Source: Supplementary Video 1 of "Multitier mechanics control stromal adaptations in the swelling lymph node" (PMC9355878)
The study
The authors immunise mice with KLH protein in complete Freund's adjuvant, which makes the draining lymph nodes swell, and measure mechanical properties of the whole organ and of its stromal cells, matrix and capsule over two weeks.

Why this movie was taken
It is an example of the whole-organ mechanical test. A popliteal lymph node from a wild-type mouse, day 2 after immunisation, was removed, cleaned of fat and placed on a glass plate in medium at 37 °C. It is seen from the side, with no fluorescent marker described. An upper glass plate, glued to a tungsten filament and coated to reduce sticking, is lowered to impose 25% strain (75% of the starting height). By the methods, lowering takes 30 s and recording lasts 20–60 min, while force on the upper plate is measured separately. The movie opens with a title card. The exact duration, frame interval and scale of this movie are not given, and the bright disc near the upper plate is not identified.

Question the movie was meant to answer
How does the shape of an explanted lymph node behave during and after a fixed compression?

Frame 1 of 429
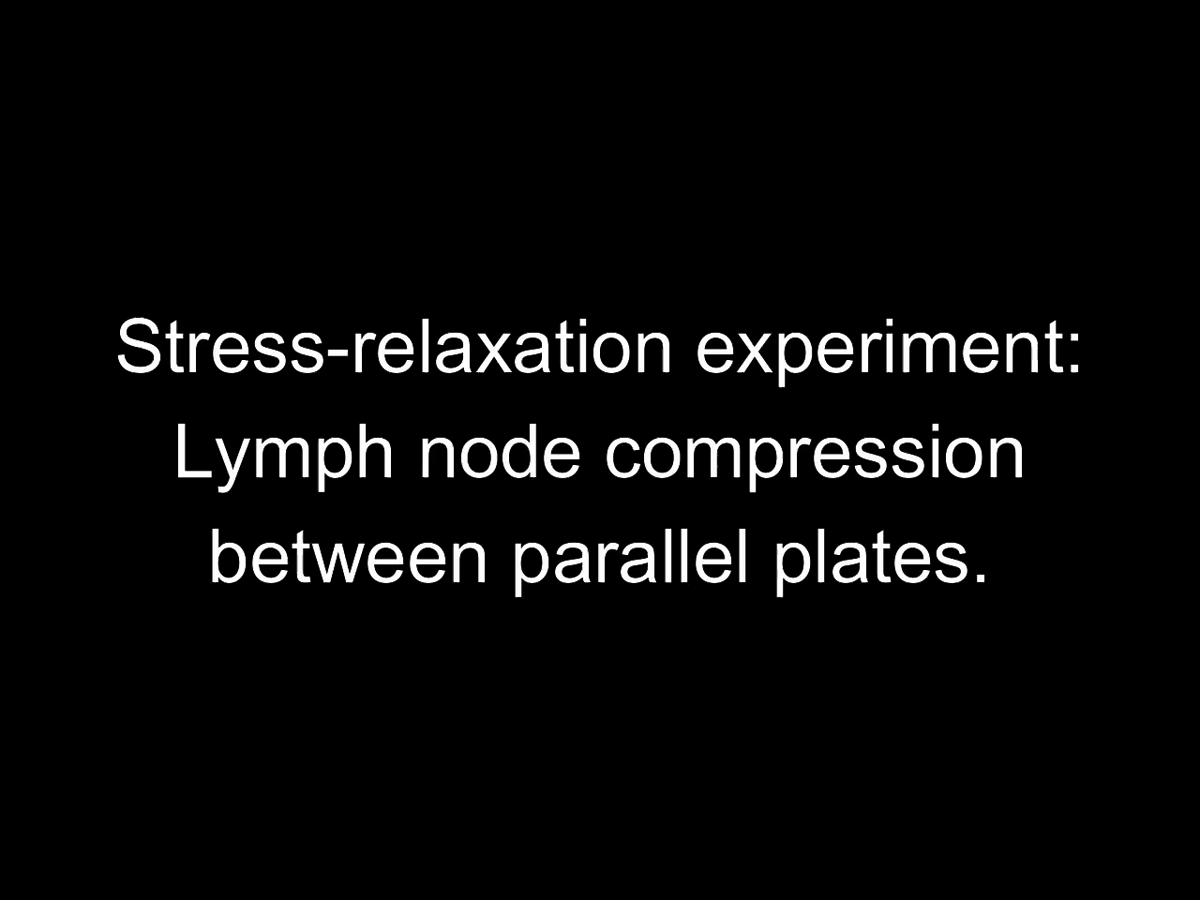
A popliteal lymph node is a small organ packed with lymphocytes and wrapped in a collagen-rich capsule. Inside, fibroblastic reticular cells form a contractile, connected network that ensheathes thin matrix fibres, and lymphocytes crawl along it; lymph and blood supply fluid and new cells. After immunisation, incoming lymphocytes are trapped and later divide, so the node must expand without losing this scaffold. In other studies of reactive nodes, dendritic cells carrying CLEC-2 engage podoplanin on the reticular cells, which lowers their actomyosin contractility and lets the network stretch. This node was taken two days after KLH in adjuvant, when early swelling is expected to come mostly from recruitment and retention of cells.

Removed from the animal, the node has lost blood and lymph flow, so its response to the plates will reflect its own tissue: the capsule, stromal tension, packed cells and trapped fluid. Holding strain fixed separates elastic resistance, which persists, from viscous resistance, which fades as cells rearrange, fibres slip or fluid drains. The force decay is recorded separately; the movie can show only shape.

The node is not yet in view: this frame is a title card announcing stress relaxation between parallel plates, so its resting shape cannot yet be judged.

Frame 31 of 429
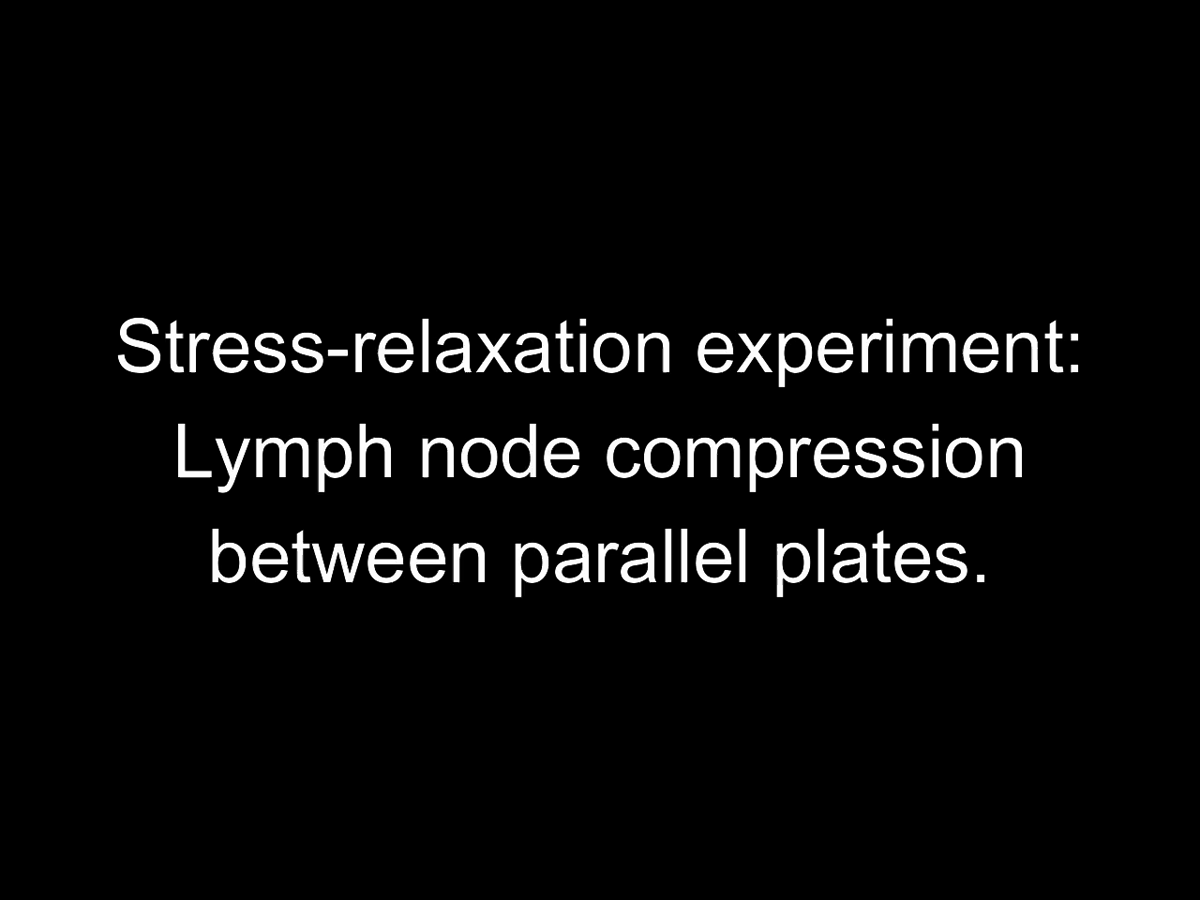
The lymph node is still out of view: the title card has not changed, so this interval says nothing about the organ's shape or its response to load, and these frames should not be counted as time spent under compression.

When the node appears, its uncompressed outline will be the reference for everything after. A rounded profile would fit a capsule and stromal network holding packed cells under tension, whereas a node already sagging onto the lower plate would suggest that its surface tension and stiffness are too weak to resist its own weight. Once the plate comes down, sideways bulging would suggest that the node largely keeps its volume over the 30 s of lowering, probably because fluid leaves cell-packed tissue slowly; flattening with little bulging would point instead to fluid being squeezed out.

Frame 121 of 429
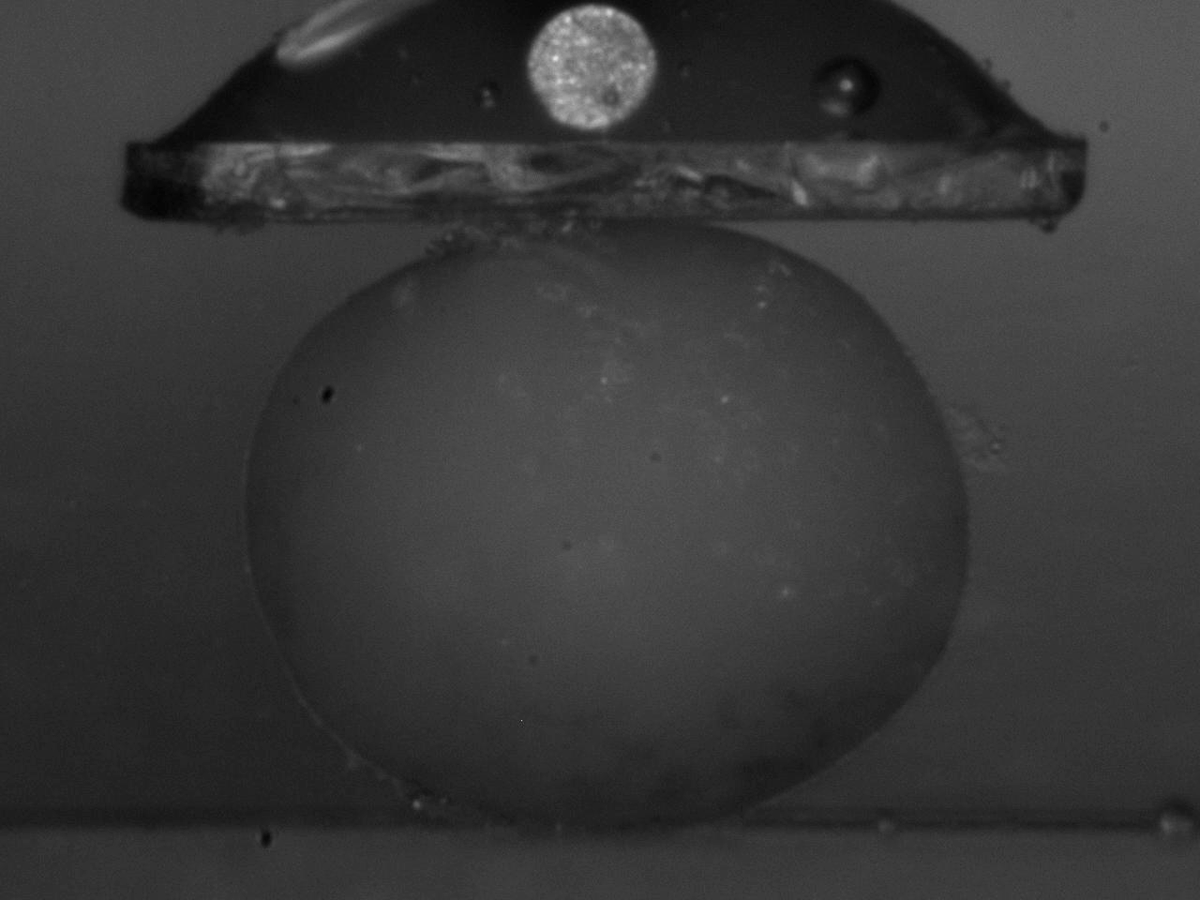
The node now stands between the plates as a rounded, self-supporting organ, slightly wider than tall, touching each plate over only a narrow part of its surface. Its smooth, convex outline fits a closed capsule and stromal network held taut around packed lymphocytes, probably at a modest internal pressure, although the outline alone cannot separate capsule tension from the stiffness of the tissue inside. My earlier sagging test was too strong: medium supports most of the node's weight, so keeping its shape shows only that it resists a small load.

The small contacts suggest that the upper plate has just touched, or has barely begun to press. With no earlier view of the node, its extra width cannot be called bulging, since popliteal nodes are naturally ovoid. The ragged tags at the top and side are probably leftover fat or connective tissue. Cell movement and fluid flow cannot be resolved here.

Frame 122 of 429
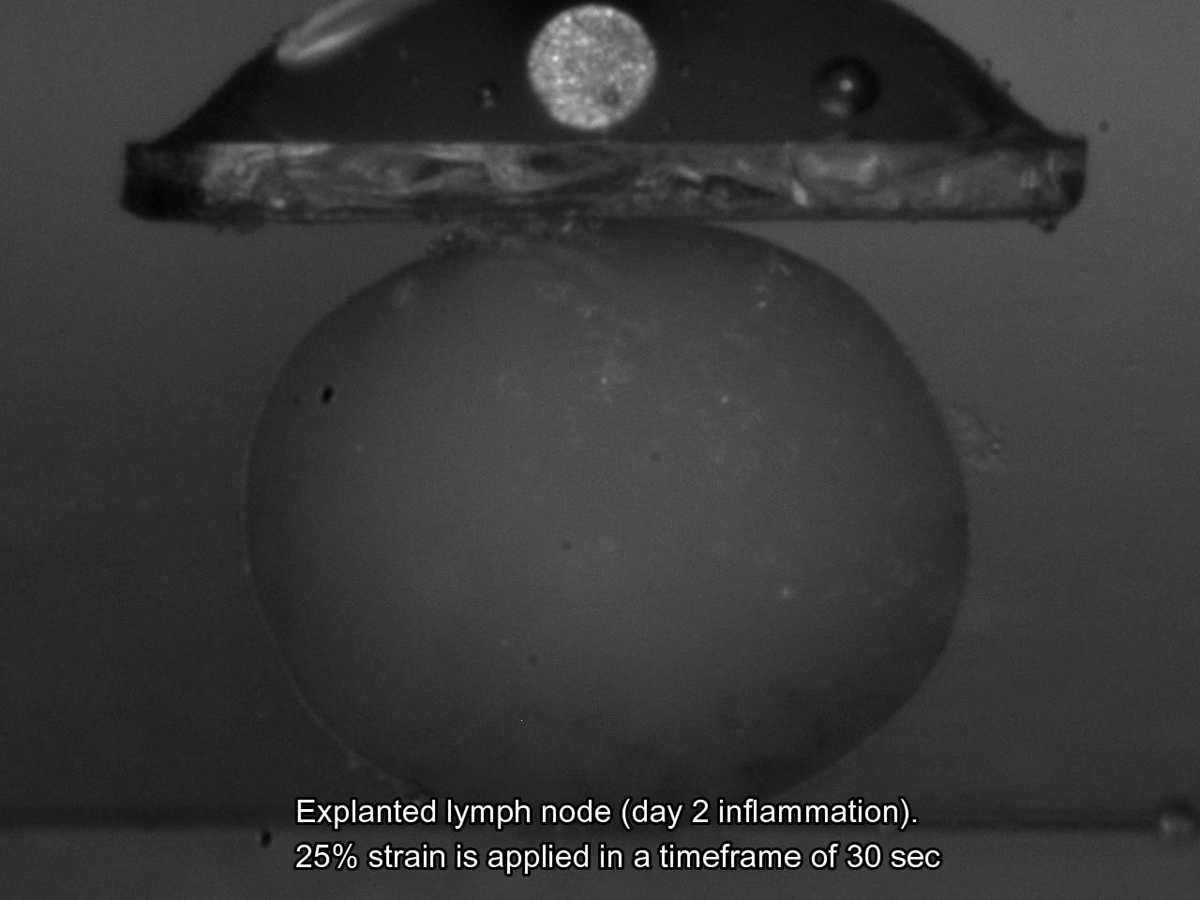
The lymph node gives no new evidence here: apart from an added caption, this frame repeats the previous picture, down to its image grain, so the matching outline, contact and surface specks do not show that the node is holding still. The caption states that 25% strain is applied over 30 s, which supports reading this as the node's shape at or near the start of compression. It also partly covers the lower contact, so spreading there is hard to judge.

The node is about 1.2 times as wide as it is tall. If it loses a quarter of its height, keeps its volume and spreads evenly, its width should grow by very roughly 15%; clearly less would suggest fluid loss or uneven spreading into the unseen depth. In other work, T cells crawl at more than 10 µm per minute on average (PMC4865483), so they would move only some micrometres in 30 s. Any reshaping during loading will therefore probably be mostly passive, with the capsule and reticular network stretching as packed cells are displaced.

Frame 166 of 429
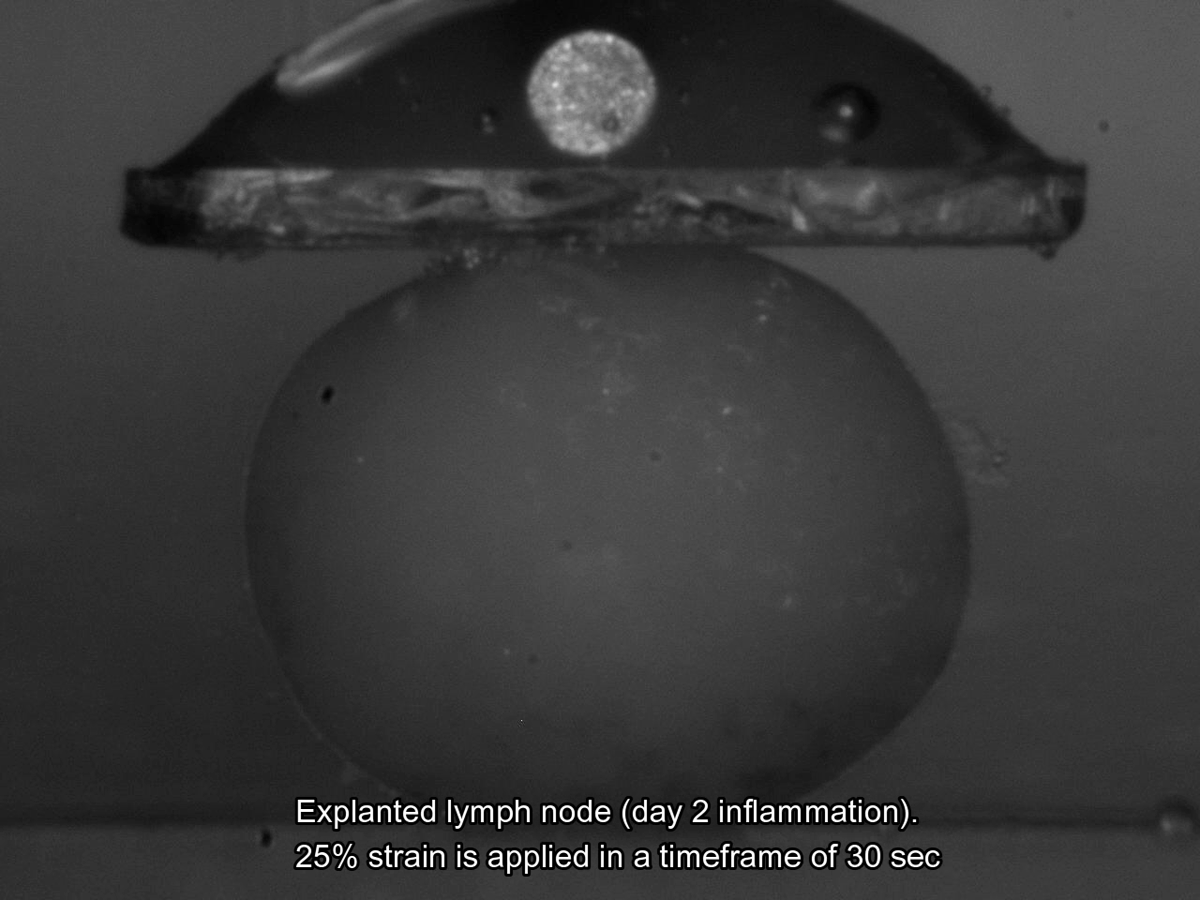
The node is now being loaded: after a brief pause the upper plate descends steadily, taking off roughly 4–5% of the node's height, so most of the 25% strain is still to come. The node yields mainly where it is pressed. Its contact with the plate broadens, while its width hardly changes and its sides stay smooth and convex. Surface specks, from near the top to well below the equator, shift toward the lower plate by broadly similar amounts, less than the plate moves. The middle therefore seems to be carried down almost as a unit, with flattening at the top and probably also at the hidden lower contact.

My width rule assumed uniform spreading and overstates early bulging: flattening two small caps displaces little volume, so the nearly constant width is not evidence of fluid loss. Underneath, the capsule probably bends flat at the contact and passes pressure to the packed cells and reticular network. Specks marking the surface cannot show that internal strain.

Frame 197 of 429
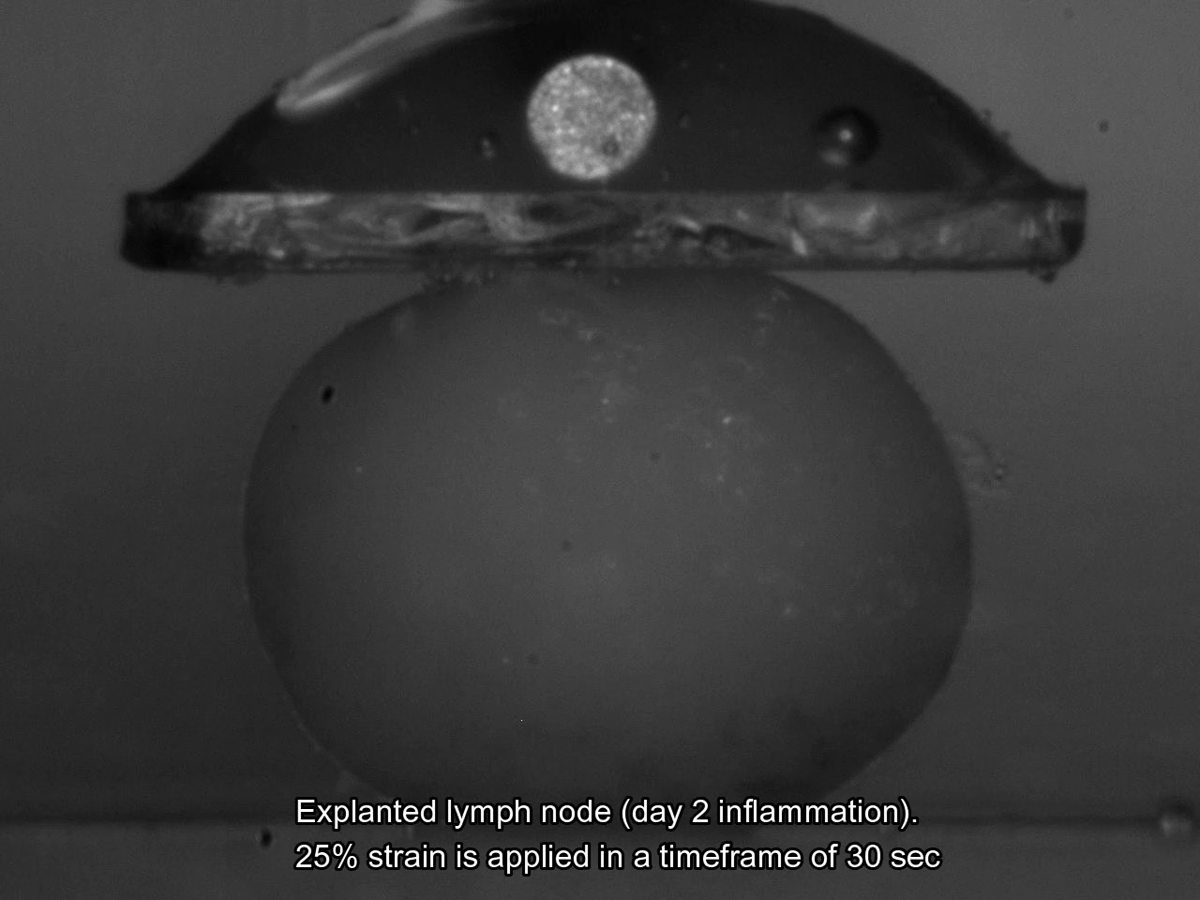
The node keeps flattening at its poles while its middle stays almost undeformed, as expected if a closed capsule confines packed cells and fluid that cannot leave quickly. The upper plate descends steadily by about another 4% of the node's original height, for a total near 8%. Contact with the plate widens, but the equator gains only about 0.5% in width. Bright surface specks, high and low, sink by roughly 40% of the plate's travel, about the same share as before, so the middle is again carried down almost as a unit. Roughly three-fifths of the shortening is therefore taken above the specks and two-fifths below, toward the partly hidden lower pole. (Dark spots that stay put are not on the tissue.)

A rounded body has nearly the least surface for its volume, so early flattening should demand little extra capsule area. Capsule and reticular fibres are therefore probably only slightly stretched so far, with steeper bulging and stretch expected later. No tear, wrinkle or expelled material is visible, but slow seepage would not show.

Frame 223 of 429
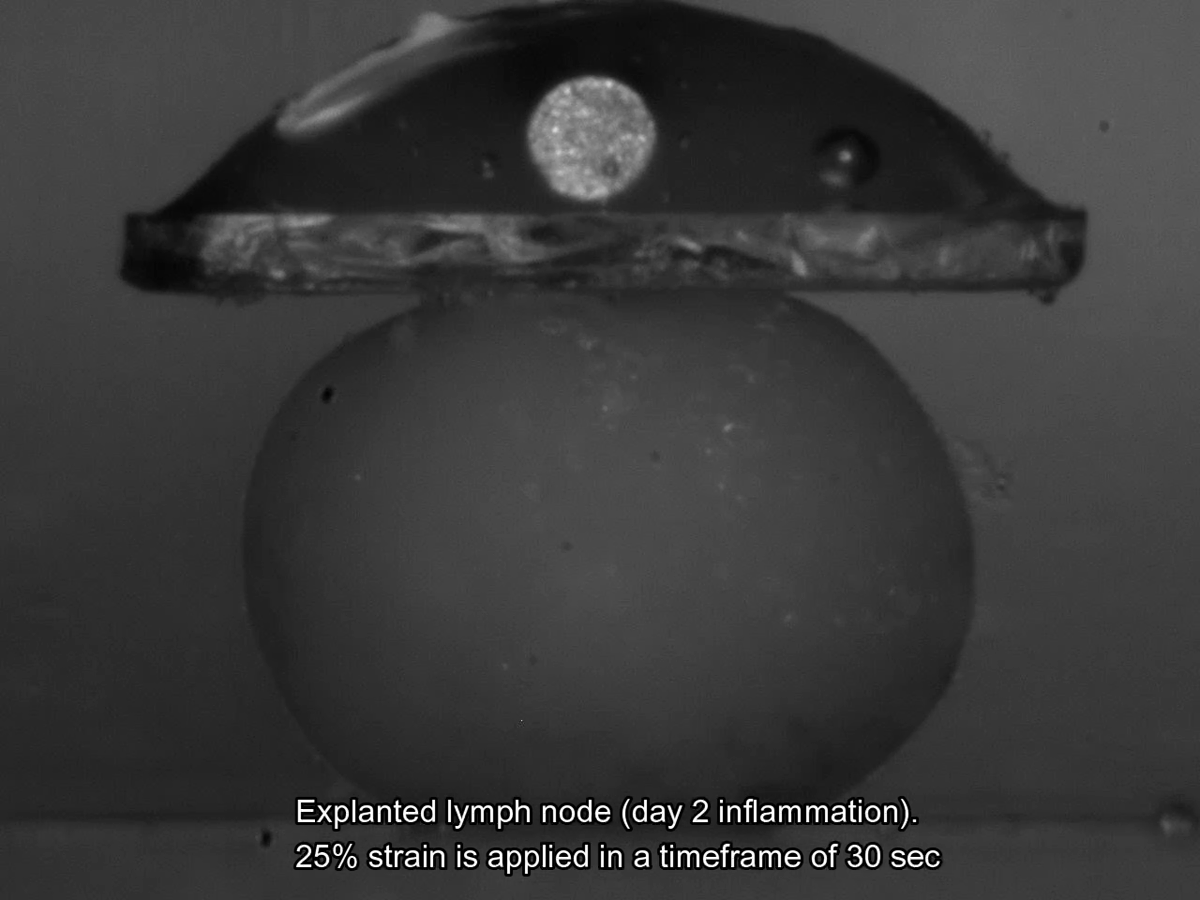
The node keeps flattening at both ends, with the larger share of the squeeze still taken above its middle. The plate descends at about the same rate, removing another 3–4% of the original height for a total near 12%. Surface specks from high on the node to below the equator sink by a little over a third of that travel, so nearly two-thirds of the shortening falls between the plate and the highest specks. That is only slightly less sinking than before and close to the measurement scatter, so it is a continuing pattern rather than a new shift toward the upper pole.

Near the upper contact, the capsule keeps rolling flat against the plate and the contact widens, while the equator gains well under 1%. The displaced cells and fluid probably fill out the shoulders or move into the unseen depth, so slow fluid loss is neither shown nor excluded. The capsule remains smooth, with no visible tear or buckle, so it still seems to transmit load as an intact, flexible shell.

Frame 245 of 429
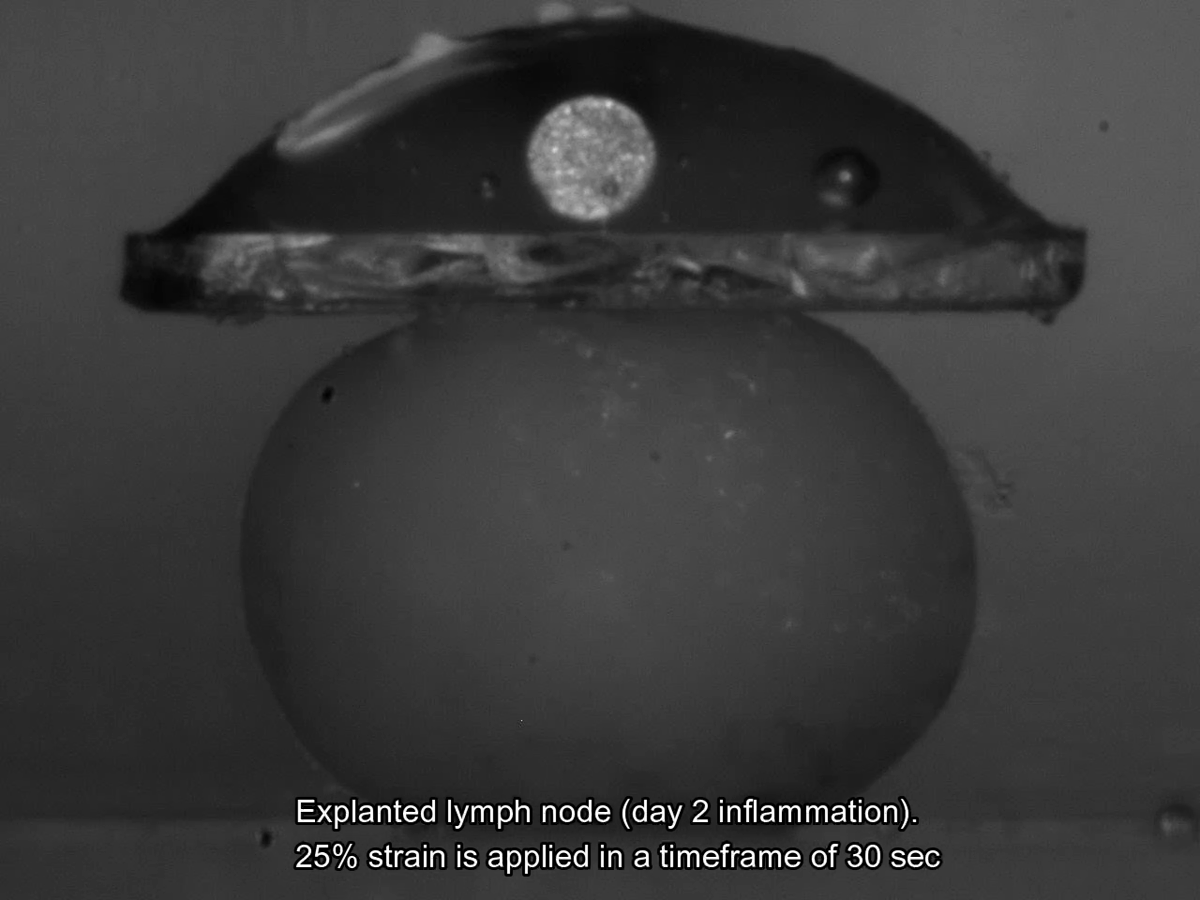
The node is beginning to turn a little more of its lost height into sideways bulging. The plate descends steadily by another 3–4% of the original height, for a total near 15%, and the equator widens on both sides by about 0.6%, somewhat more for the height lost than in earlier intervals but still a small change. Even, volume-conserving spreading would predict nearly 2%, so most of the displaced tissue probably fills out the shoulders or the unseen depth; fluid loss is still not excluded.

Surface specks again sink by roughly a third of the plate's travel, so the part above them still takes most of the shortening. With the poles already blunted, the confined cells and fluid probably now push harder on the side walls, drawing capsule collagen and the reticular network into hoop-like tension around the equator. That is inferred: neither pressure nor fibre stretch is visible. The capsule stays smooth and convex, with no visible tear or escaping tissue.

